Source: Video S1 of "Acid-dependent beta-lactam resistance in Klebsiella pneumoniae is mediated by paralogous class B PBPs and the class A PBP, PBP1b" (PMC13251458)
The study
The authors grow the urinary tract isolate K. pneumoniae TOP52 and gene deletion mutants in LB buffered to acidic (pH 4.8) or neutral (pH 6.8) pH, and compare cell shape, division and response to beta-lactams.

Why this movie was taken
It belongs to a pair of conditions testing a mutant deleted for ftsI2, which encodes PBP3PARA, a second copy of the division transpeptidase PBP3. Mutant cells grown in acidic LB were spotted onto LB agarose pads at either acidic or neutral pH and filmed live; no antibiotic is mentioned. The caption does not say which pad pH this movie shows. Single panel, phase contrast, 100x objective, 37°C: bacteria appear dark on grey. Pads for time lapses contained propidium iodide (marks loss of membrane integrity), but that signal is not in this movie; Video S2 is the fluorescence counterpart. 31 frames, one every 2 min; the printed clock runs 00:00 to 01:00 (read as h:min). White scale bar, length not stated.

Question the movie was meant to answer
How do acid-grown cells without PBP3PARA grow and divide, if at all, over time on the pad?

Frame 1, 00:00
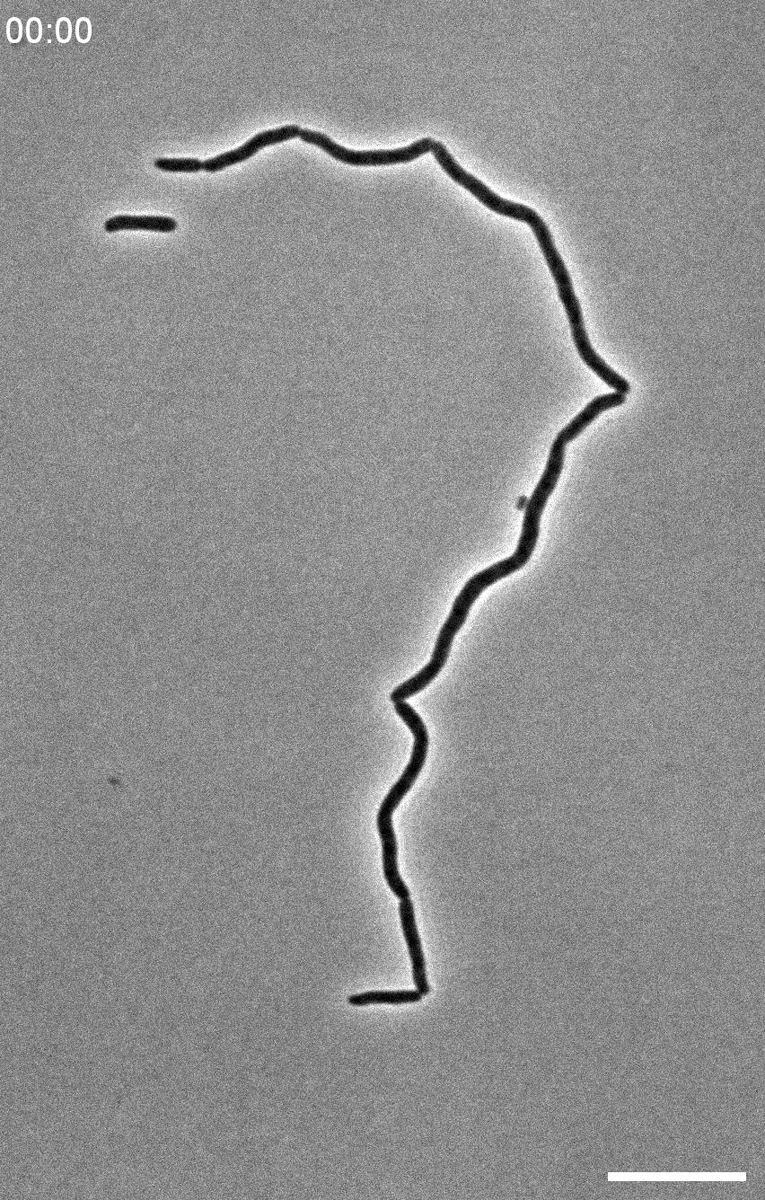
In a rod-shaped bacterium such as *Klebsiella*, the peptidoglycan wall is extended along the flanks by the elongation machinery. At division, FtsZ recruits a septal synthase, FtsW with the transpeptidase PBP3, which builds and crosslinks the wall between daughters, and amidases then split that septum so they part. Without septal crosslinking, a cell keeps elongating and copying its DNA but becomes a filament; if septa form but are not split, the cells stay chained. This mutant lacks the second PBP3, PBP3PARA, so the film asks whether acid-grown cells can still divide with the remaining PBP3.

At the start, elongation has clearly outrun separation. One continuous, winding structure has roughly twenty times the length of the free rod beside it, yet keeps a nearly even width, so sidewall growth has probably stayed rod-like. It is not one uninterrupted filament: narrow notches and sharp kinks, including near both ends, suggest cell junctions, with short units at the ends and much longer ones between. Division has therefore probably been infrequent rather than absent, with daughters still attached or simply abutting; phase contrast cannot show whether their cytoplasm is shared. The uniformly dark bodies argue against lysis so far. These shapes reflect the earlier acidic culture, since growth on the pad has yet to be seen.

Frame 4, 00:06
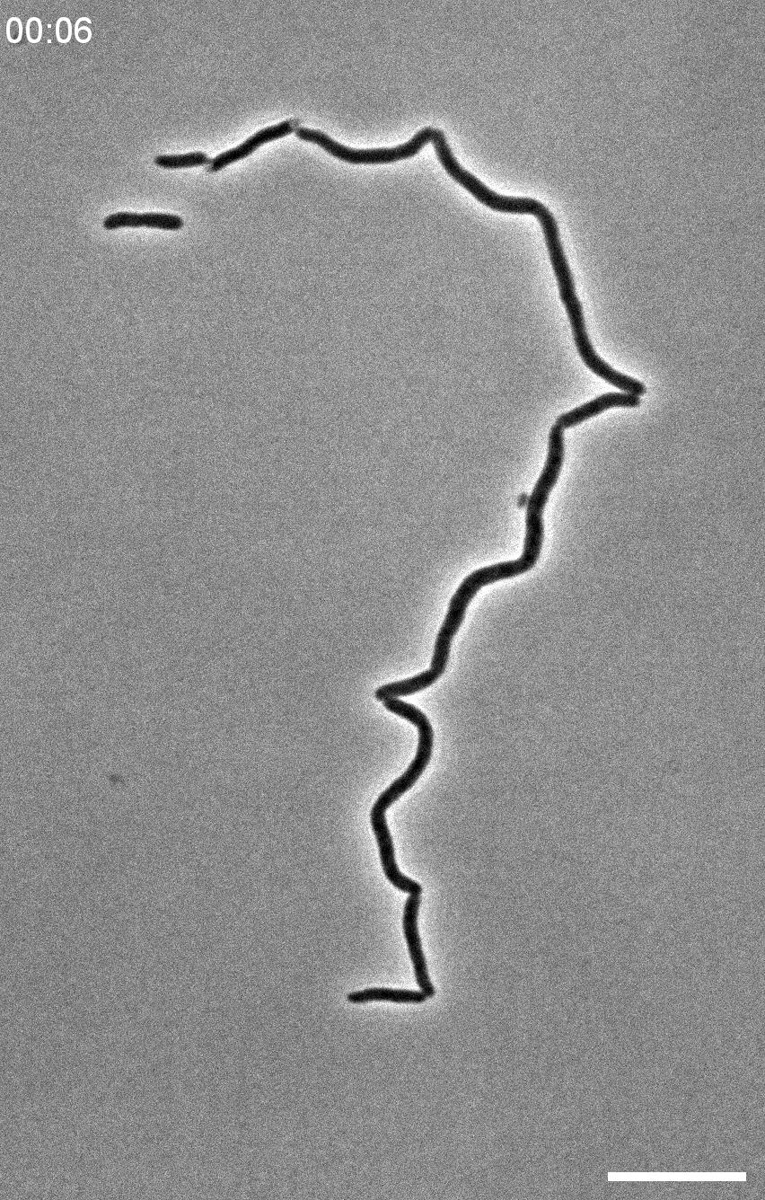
The cells are growing on the pad, and both the free rod and the chain elongate without obvious widening. The free rod lengthens by roughly 10% in 6 minutes, which would mean a doubling time of about 40–45 minutes if sustained, and the two long filaments that meet at the lower hairpin gain about 11–13%. Sidewall synthesis therefore works without PBP3PARA.

Insertion of wall along the chain probably explains its buckling. Its outer ends barely move, likely held by friction with the agarose, so the added length pushes the joints outward: both hairpins project further and the bends steepen. Sharp joints act as hinges between separate units. At the two joints nearest the upper end, neighbouring tips are now offset, and the sharpest hairpin shows two tips side by side, which strengthens the case for completed septa there. No new constriction is clear yet.

At 00:06 the second unit at the chain's upper end abruptly draws its dense cytoplasm back from both poles, leaving pale caps, and its dark body is about a tenth shorter than at the start. Its neighbours do not change, so defocus is unlikely. This resembles plasmolysis, in which the cytoplasm loses water and pulls away from the wall. A brief envelope or ion-balance disturbance in that one cell is a guess.

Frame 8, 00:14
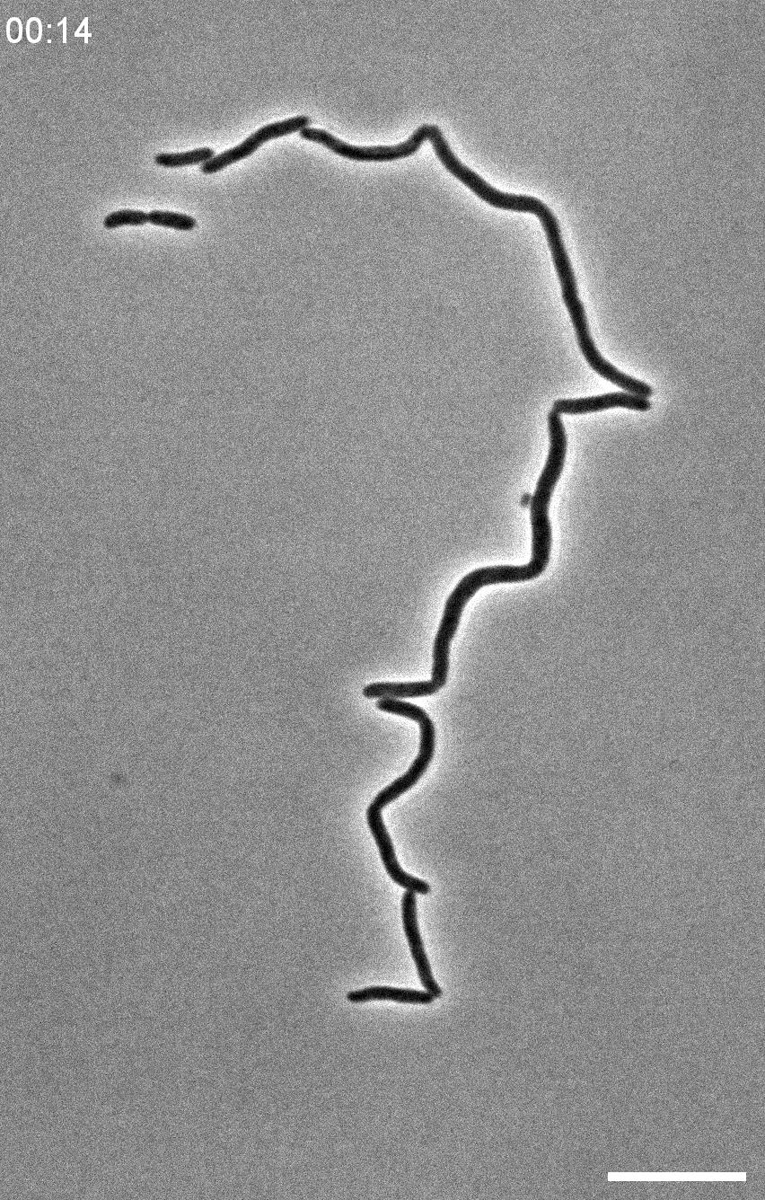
The free rod is now dividing, so the remaining PBP3 can probably support septation in at least this mutant cell. Its midcell draws in over the last few minutes and by 00:14 shows a deep waist, with the two halves slightly angled; phase contrast cannot tell whether the septum is sealed. Elongation continues meanwhile, by about 15–20%, or a doubling in roughly 35 minutes. The machinery may have assembled before imaging, and with the pad pH unknown, this need not reflect division in acid.

The second upper unit refills its pale poles by 00:08 and keeps growing, so its cytoplasmic retraction was reversible. Growth in the rest of the chain is becoming uneven. The filament just below the lower hairpin and the short unit beyond it stop lengthening at about 00:08–00:10, and the third unit from the upper end makes no gain. The long filament between the two hairpins still lengthens by about 13%. Propidium iodide imaging of this same field (Video S2) shows a faint signal in the third unit at 00:10, so its envelope is probably slightly leaky already.

Neighbouring poles slide past each other at the lower hairpin and at the joints near both ends, which suggests completed divisions with weakly held or merely abutting daughters. Just below the upper hairpin, a bend sharpens into a pinched corner, perhaps a septum acting as a hinge. No filament in the chain clearly constricts.

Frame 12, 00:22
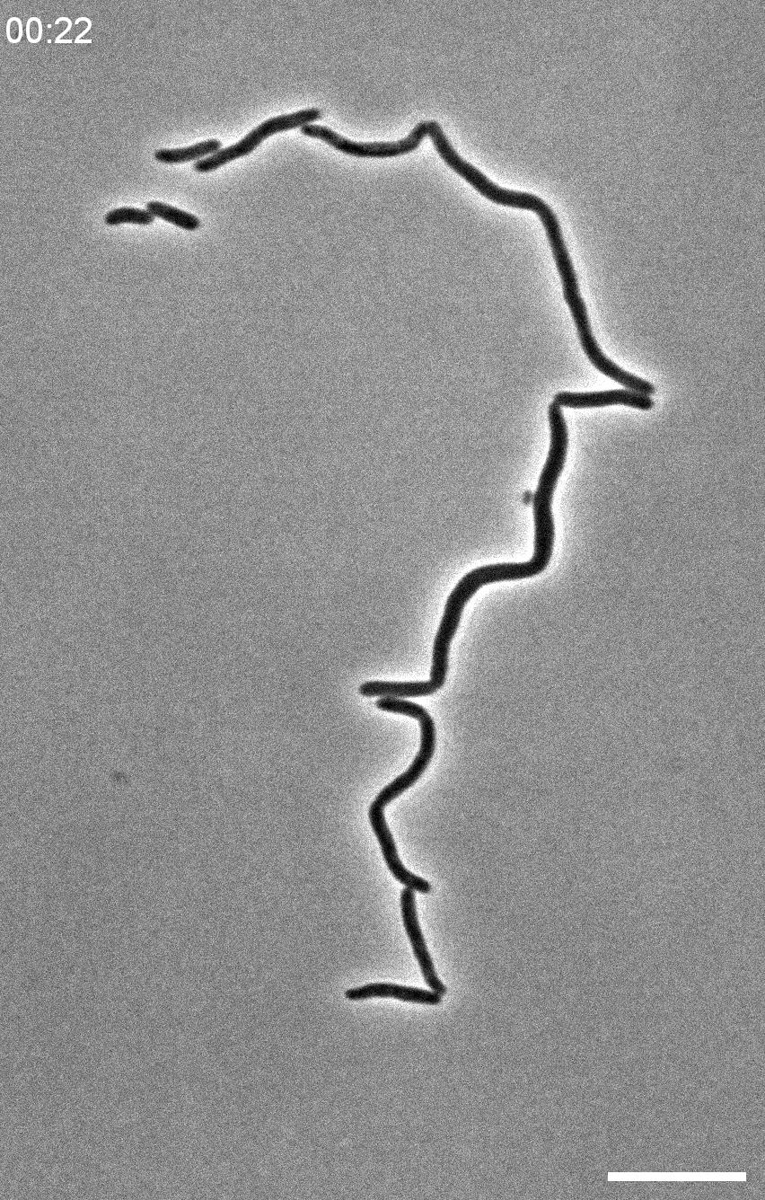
The free rod completes its division. Between 00:14 and 00:18 its two halves slip out of line, and by 00:22 their new poles overlap side by side. That requires a sealed septum and at least partial splitting of the wall between them, so in this mutant cell the remaining PBP3, with the amidases, can probably finish cytokinesis. The daughters' outer poles barely shift, so their continued growth probably pushes the new poles past each other.

The arrest of growth now reaches every long filament. The two units at the chain's upper end lengthen by roughly 10–15% and overlap further, and the lowest unit by about 10%, whereas the long filament between the hairpins, still growing at 00:14, gains almost nothing. The earlier doubling estimate of about 35 minutes therefore does not apply to the whole chain. Wall stress, failed division or poor adjustment to the pad are all possible causes. No filament shows a clear new constriction.

The third unit from the upper end begins to look paler and unevenly dense, so it may be losing cytoplasm. In the propidium iodide counterpart (Video S2) its signal is still weak but stronger at 00:20 than at 00:10, which fits a slow leak rather than sudden lysis. The other long bodies stay dark.

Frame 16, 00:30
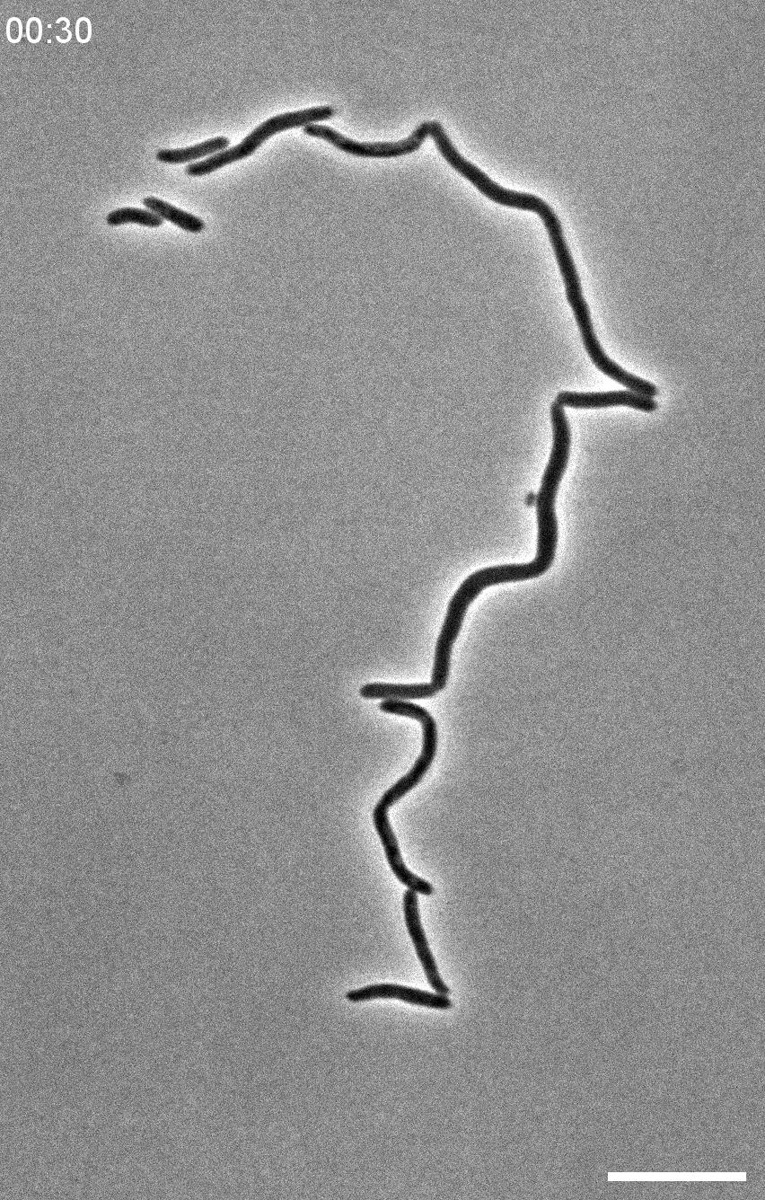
The split between growing and arrested cells holds, and in some arrested cells the envelope is now failing. Both daughters of the free rod lengthen by roughly 15–20% and slide further past each other. The second unit at the chain's upper end gains about 17%, extending at both poles, and the uppermost and lowest units about 10%. The long filaments gain nothing beyond a shared drift, and their hairpins stop projecting. The short unit just above the lowest cell is also arrested, although it began about as long as the fast-growing second unit, so length alone does not decide which cells grow. Since all share one pad, lack of nutrients or pad pH alone cannot explain the arrest; individual damage is more likely.

The third unit from the upper end stays unextended, paler and patchier than its neighbours. The other arrested cells remain dark here, but darkness does not prove an intact membrane. In the propidium iodide counterpart (Video S2) at 00:30, dye has entered both filaments that meet at the lower hairpin, brightest at their two facing tips and fading away from them. The leak therefore probably starts at or near those neighbouring poles. Since facing poles are usually made by one earlier septum, faulty septal wall is a possible cause, but that is a guess. No new constriction appears.

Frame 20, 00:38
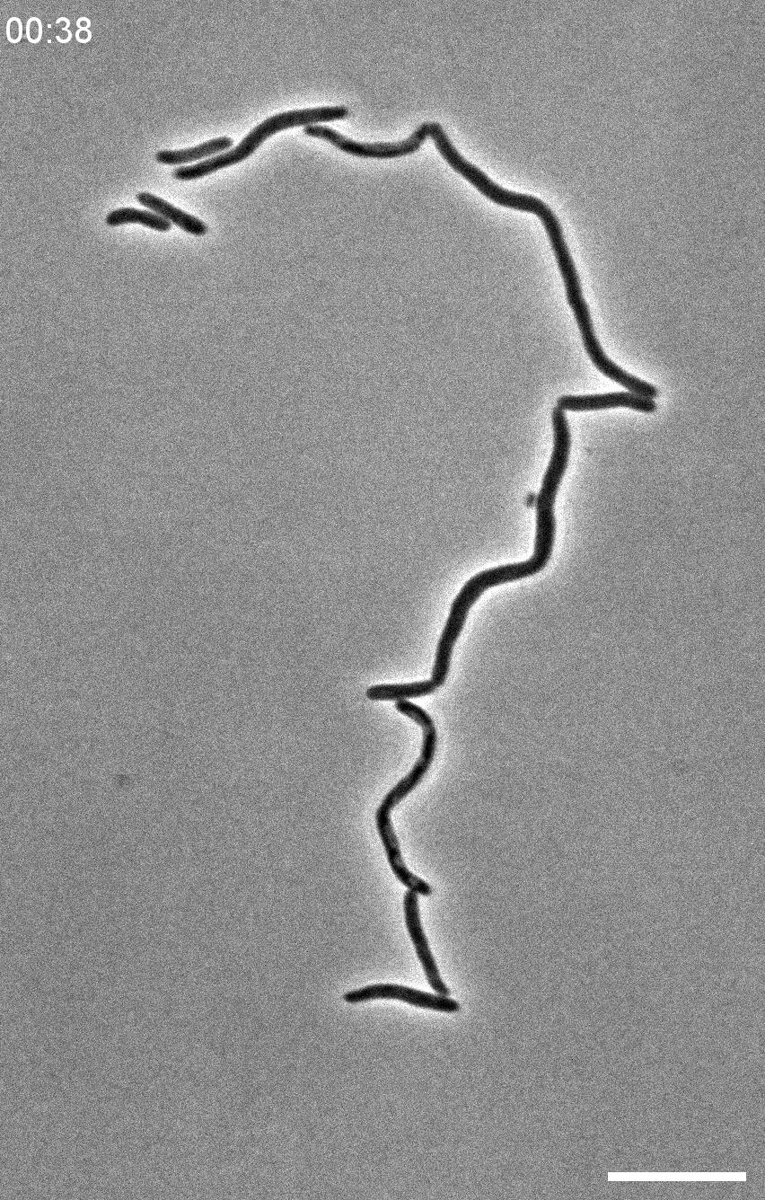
The two filaments that meet at the lower hairpin go from arrested to failing, and they do so together: both are probably losing turgor through leaky envelopes. From about 00:32 the upper tip of the filament below the hairpin draws back steadily, shortening the cell by about 7% and uncovering part of the neighbouring pole, while its other end stays put. It also thins, and pale gaps break up its lower part. Over the same minutes the tip of the filament above the hairpin retreats more modestly, though its body stays dark. In other Gram-negative bacteria, an elastic wall shortens when turgor falls, and the cytoplasm can shrink into patches. That fits better than unbending alone, and propidium iodide had already begun to enter both tips at 00:30 (Video S2), so loss of membrane integrity comes before the visible shrinkage.

The third unit from the upper end stays pale and patchy, which makes defocus a less likely explanation. The filament above the upper hairpin remains dark and unchanged, so arrest need not mean immediate collapse.

Elsewhere the free rod's daughters and the second upper unit lengthen by about 15–20%, and the lowest unit by about 10%, so the failure remains confined to individual cells. No new constriction is clear.

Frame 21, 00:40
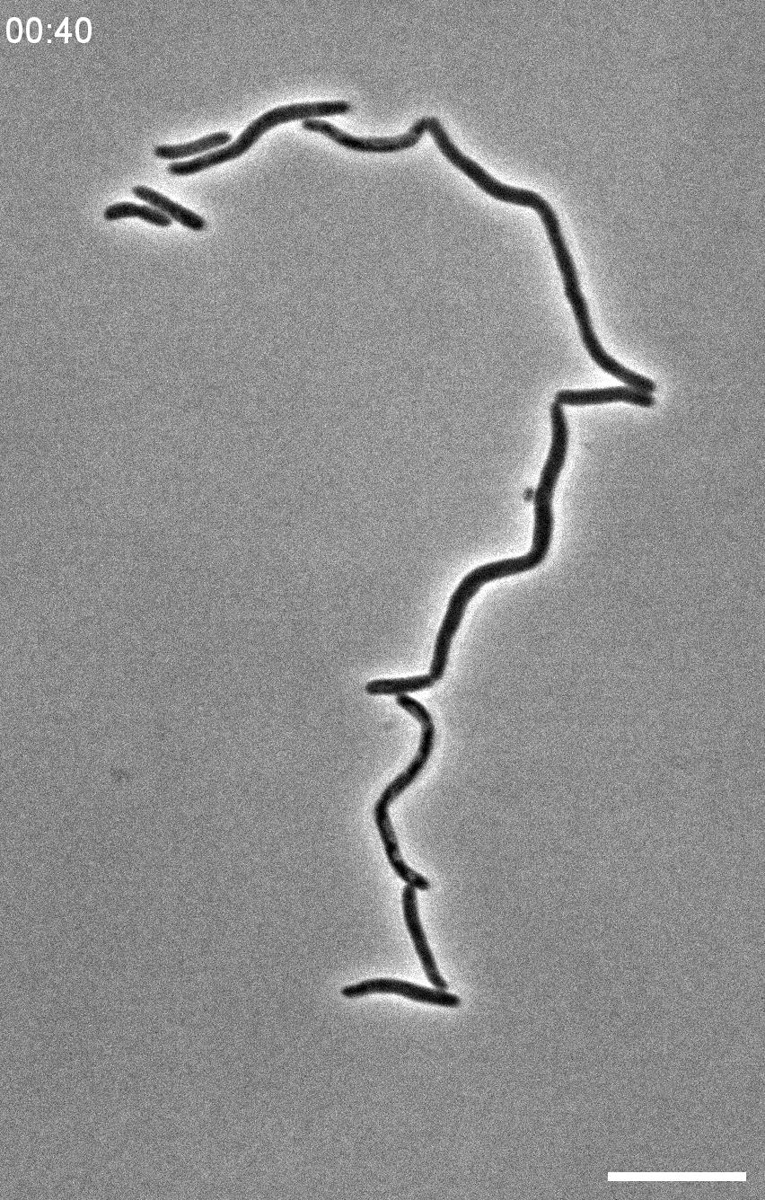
The split between growing and failing cells persists, with little visible change in shape over these 2 minutes. The second unit at the chain's upper end still extends at both poles, by roughly 4%. The free rod's daughters and the lowest unit gain only a few percent, close to the measurement limit but in line with their earlier growth. Their wall synthesis therefore continues, although none shows a clear new constriction.

The filament below the lower hairpin retracts more slowly than before, and pale gaps remain in its lower part. It has probably already lost most of the turgor that stretched its wall.

The filament above it, between the hairpins, stays dark and nearly full-width, but this no longer means it is intact. In the propidium iodide counterpart (Video S2) at 00:40, both filaments that meet at the lower hairpin stain strongly, and in the upper one the dye fades along its length and stops sharply at the pinched corner below the upper hairpin. Membrane failure can therefore leave a cell dark in phase contrast, and that corner is probably a closed septum that keeps the dye from the next cell. The filament above the upper hairpin and the growing cells do not take up dye, and the third upper unit stays only weakly stained.

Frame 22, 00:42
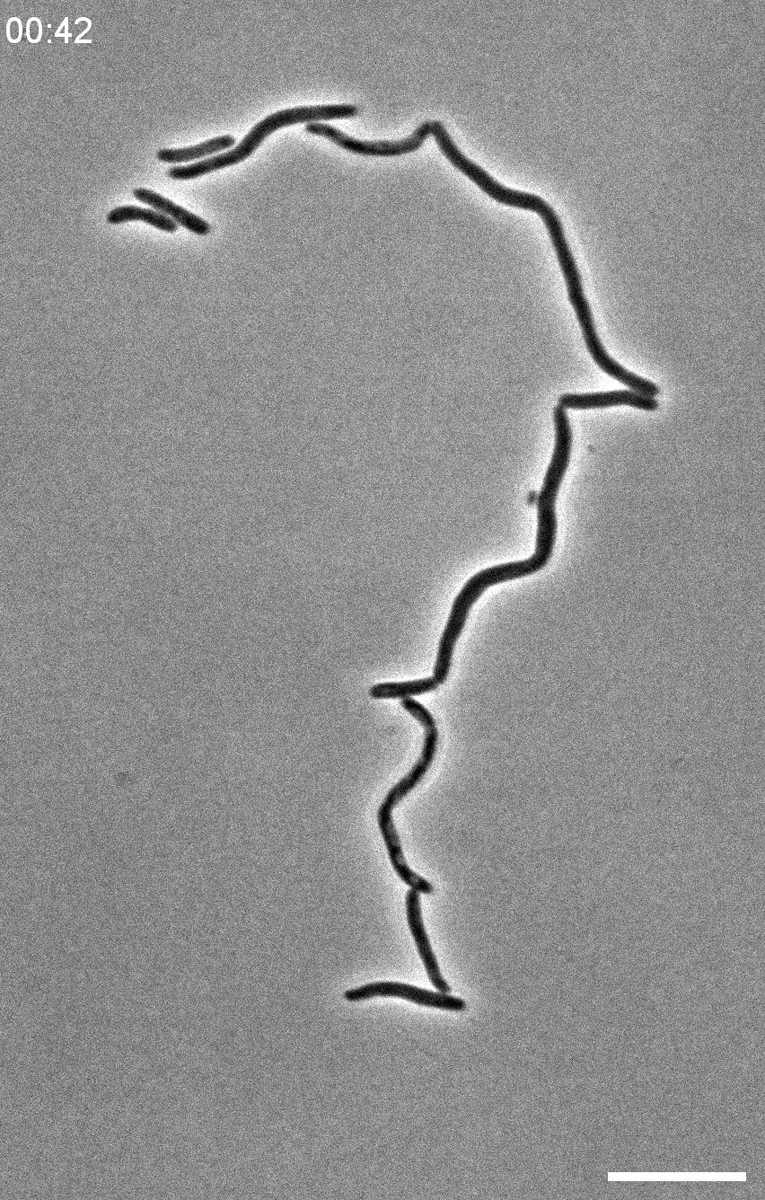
The system barely changes over these 2 minutes, and the two filaments that failed at the lower hairpin settle rather than burst. The one below still draws its tip back, but far more slowly than at 00:32–00:38, and the tip of the one above creeps back slightly too. This fits elastic walls relaxing toward their unstretched length after turgor fell, with most of the shrinkage already over. The lower filament stays patchy without dissolving into a ghost. The upper one stays dark although propidium iodide had filled it by 00:40 (Video S2), so its membrane has failed while most of its dense contents remain. It is therefore not simply arrested and turgid.

The free rod's daughters and the second upper unit still lengthen by several percent, in line with continued wall synthesis. The filament above the upper hairpin stays dark and the same length, and it took up no dye at 00:40, so it remains arrested but apparently intact. No cell shows a clear new constriction, including the daughters, which are still lengthening after their last division.

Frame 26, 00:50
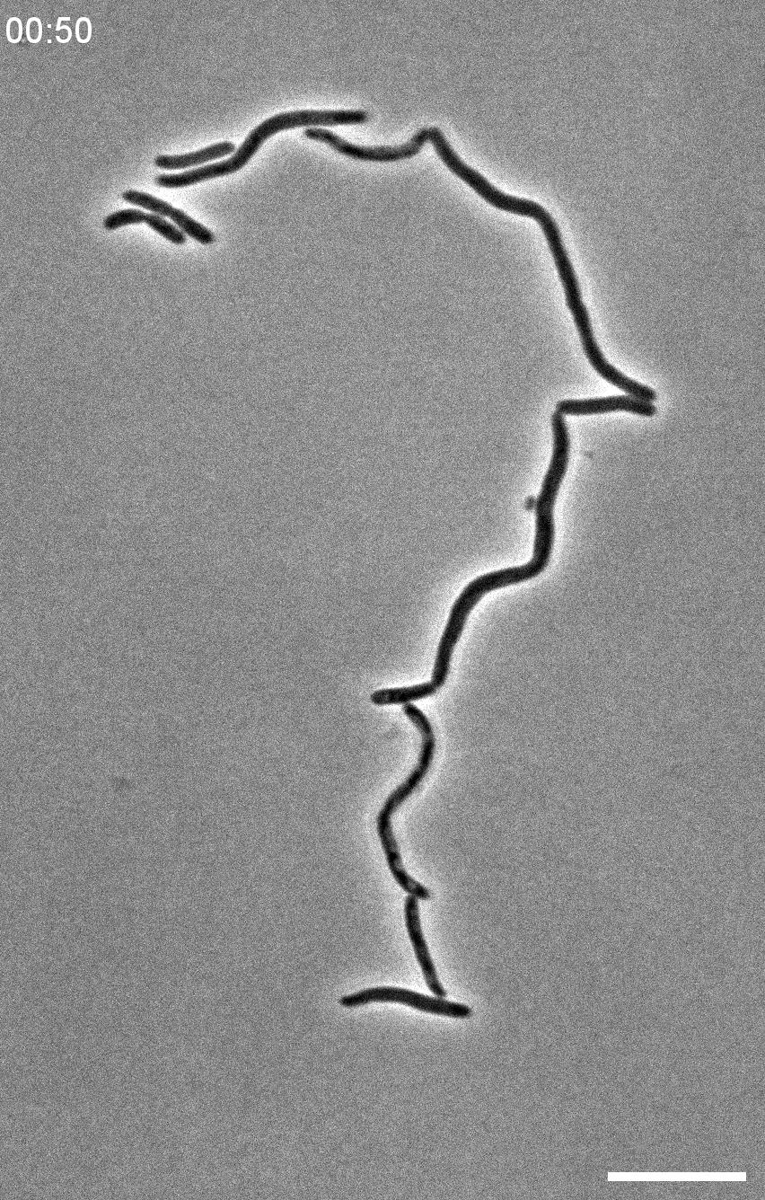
Growth stays confined to a few cells, and the free rod's lineage starts to divide again. Its daughters each gain roughly 20–25% in 8 minutes, a doubling in about 30 minutes or slightly less. The lower daughter narrows near midcell from about 00:46 and by 00:50 bends there at a definite waist, so a new septum is probably forming. The upper daughter shows only a faint notch. The second upper unit gains about 12%, extending at both poles, and the lowest about 10%, neither with a waist. The uppermost short unit gains at most a few percent and is thinner and paler than the second unit beside it, so growth is fading there as well.

The filament below the lower hairpin remains thin and patchy and creeps back only slightly. The arm of the filament above it keeps shortening slowly, and its tip is now uneven, with pale patches, as expected of a cell losing turgor. In the propidium iodide counterpart (Video S2) at 00:50, both are brightly stained from end to end, and dye is entering the short unit beyond them, strongest at the pole touching the failed filament. Leakage is therefore appearing in a third cell, next to one that has already failed. The filament above the upper hairpin stays dark and unstained.

